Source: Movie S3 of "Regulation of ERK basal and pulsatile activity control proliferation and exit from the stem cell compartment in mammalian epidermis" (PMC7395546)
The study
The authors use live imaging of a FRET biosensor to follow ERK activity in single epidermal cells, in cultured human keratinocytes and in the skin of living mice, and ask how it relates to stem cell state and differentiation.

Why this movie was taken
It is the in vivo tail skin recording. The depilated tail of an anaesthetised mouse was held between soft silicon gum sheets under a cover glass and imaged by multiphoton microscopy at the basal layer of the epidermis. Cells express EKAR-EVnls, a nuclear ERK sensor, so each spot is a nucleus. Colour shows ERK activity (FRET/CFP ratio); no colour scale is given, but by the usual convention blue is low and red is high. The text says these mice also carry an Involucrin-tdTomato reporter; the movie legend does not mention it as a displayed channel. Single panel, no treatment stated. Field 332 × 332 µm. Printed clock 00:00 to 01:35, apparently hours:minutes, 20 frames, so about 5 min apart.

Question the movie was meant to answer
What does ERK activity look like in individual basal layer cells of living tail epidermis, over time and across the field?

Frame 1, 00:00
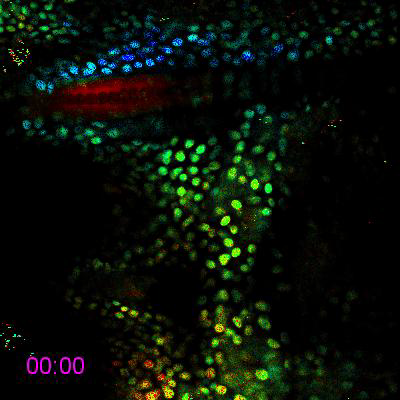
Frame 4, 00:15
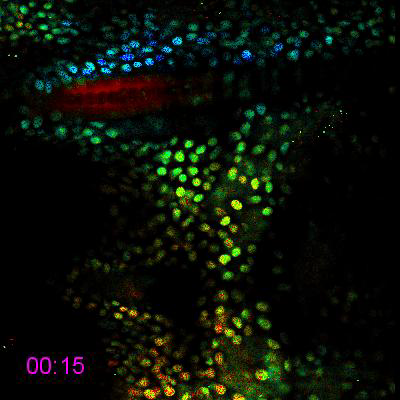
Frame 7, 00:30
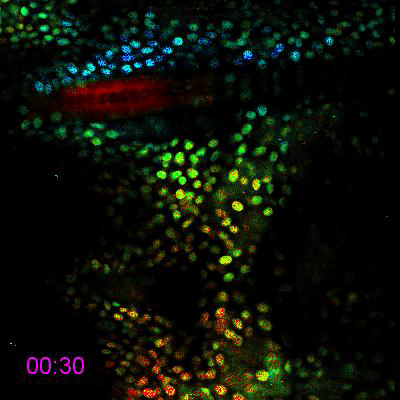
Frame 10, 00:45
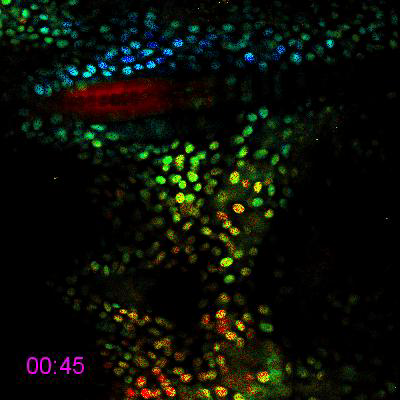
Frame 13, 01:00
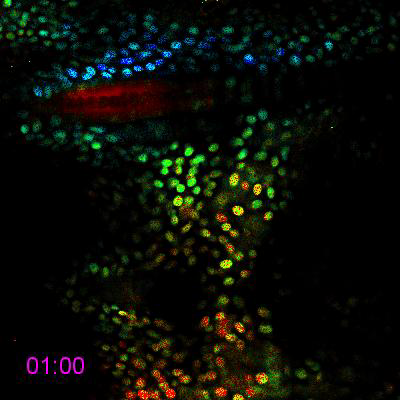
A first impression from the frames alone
One-sided, sharply bounded low-ERK territory beside a follicle. Seen: the lowest EKAR-EVnls ratios form a continuous band along only one side of the follicle. The band outlasts the visible shaft. Cells on the opposite side of the same follicle are higher, cells beyond the band are intermediate to high, and cells around the probable second follicle are not low. The rank holds for 95 min. Known: tail epidermis is divided into scale and interscale, and follicles have a front and back polarity. Inference: the band may be a territory with its own ligand supply, adhesion or phosphatase setting, not a general follicle-lining property. The main rival is tissue tilt, because scattering removes short-wavelength CFP faster and would raise the ratio of deeper cells. A low band with higher cells on both sides is harder, but not impossible, to explain by tilt.

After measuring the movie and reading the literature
A low-ERK strip beside one tail hair
In one patch of living mouse tail skin, 36 of 39 cells along one side of a hair show a lower average ERK sensor reading than every cell counted on the other side over 95 minutes, but with one hair and no depth information a real territory cannot be told from an imaging gradient.

What would settle this could not be run: ratio at matched depth, an ERK-insensitive sensor in tail, and more follicles. The movie offers one plane and one usable hair, so everything below concerns that hair only.

The first reader saw something real in the pixels. Of 39 nuclei in the band, 36 have a lower average index than the lowest of 15 on the opposite flank, and in 20 of 20 frames all 15 flank cells exceed the band median. At equal distance from the hair axis the sides read 0.17 and 0.40. Of the 39 lowest nuclei in the field, 30 are in the band.

The boundary is not sharp. Of 30 cells just beyond the band, 25 overlap its range, and correcting for brightness cuts the gap from 0.115 to 0.069. At medium brightness there is no gap. The index climbs over about 30 um.

A field-wide ramp explains some of this, not all. Extended across the hair from 64 nuclei, it predicts 0.21 (0.13-0.29) where 0.22 is seen, but 47 of 50 cells beyond the band read higher than it predicts. The feature is thus a trough at the low end of a ramp. The whole field is smooth: neighbours predict 73-88% of between-cell variation, against 26-37% in cultured cells with the same nuclear sensor. Tissue-scale control could give that; so could scattering with surface relief, or tdTomato leaking into the 575-610 nm FRET band printed in the Methods, perhaps a misprint.

The source paper partly shows the pattern. Fig. 6M appears to be this field upside down (post hoc landmark fit). Its pulse map has the band nearly all pulse-poor, and the opposite flank mostly so. That favours a both-sided property, although the probable second follicle's surroundings are mostly pulse-rich, and my own weak fluctuation measure found the flank livelier than the band. Pulse calls use a fixed ratio threshold, so they are not independent of a low ratio. The text reports no significant clustering in tail and does not mention the follicle.

Earlier work makes a quieter follicle border plausible: follicles open into interscale, which divides more slowly than scale. In ear, by contrast, bursts of ERK start preferentially near follicles.

My judgement: regional difference plus gradient 45%, purely optical field 30%, one-sided territory 17%, different layer 7%. Seen: a persistent trough beside one hair. Untested: its cause, its depth, and whether any other follicle has it.

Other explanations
1. Purely optical/spectral field, about 30%. For: smoothness; haze 2-4 px from nuclei has the nuclear hue (band 0.19, wedge 0.65, bottom 0.74), though blur would do this too; Methods as printed put FRET at 575-610 nm in Involucrin-tdTomato mice (perhaps a misprint), so tdTomato could raise the ratio; shorter wavelengths scatter more. Against: ramp reverses beyond the band (47 of 50 cells), so uneven relief is needed; regions drift apart in time (bottom 0.687 to 0.836, band beside shaft 0.183 to 0.163). 
2. Genuine one-sided low-ERK territory, about 17%. For: 36 of 39 cells, all 20 frames, higher cells on both sides. Against: no resolved edge (25 of 30 overlap), one follicle, opposite flank also pulse-poor in Fig. 6M, no depth control. 
3. Band cells are another layer (follicle wall cut obliquely, or committed cells), about 7%. For: Fig. 6J shows relief beside hairs. Against: no marker displayed; mean-ERK layer differences in ear were small and variable. 
4. Display, bleaching or drift artefact, about 1%: rank stable, drift corrected, 0.4% saturated.

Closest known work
Nearest: PMC7395546 (source, opened): pulse map of apparently the same field; differs in plotting pulses not mean level and in not noting the follicle. PMC4337632 (opened by keyword): same sensor in ear and back skin; about 50% of ERK bursts begin within 50 um of follicles, covering 26% of ear skin, so the follicle region is a burst origin rather than a low zone; tail not found in passages read. PMC3757744 (opened by keyword): tail scale and interscale are separate lineages with different division rates, follicles open in interscale; Lrig1, an EGF receptor inhibitor, marks the junctional zone and is raised in dermal fibroblasts under interscale; no ERK activity measured in passages read. PMC7383902 (opened by keyword): scattering by wavelength and the display mode; no ratio-depth correction in passages read. Seven searches (titles and abstracts of open papers only) found no one-sided low ERK beside a tail follicle. Left as new: only the mean-level trough beside one follicle, unreplicated.

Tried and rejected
Brightness as the whole cause: rejected for band against flank, not for the outer edge, where it takes about 40% of the gap (0.115 to 0.069; within the top region brighter cells read lower, rho -0.61). A simple linear ramp as the whole cause: compatible with the band, rejected beyond it (47 of 50 cells above prediction); a whole-field plane gives R2 0.74 with band residual -0.10 and cells above +0.07. Own pulse measure: slow fluctuation 0.019-0.020 in the band against 0.029-0.032 in the flank, which would contradict equal quietness on both sides, but hue compresses at the blue end and flank cells are few, so not relied on. Haze far from nuclei: too dim for a shading map. Movie S2: cytoplasmic sensor and saturated display, smoothness value ignored.

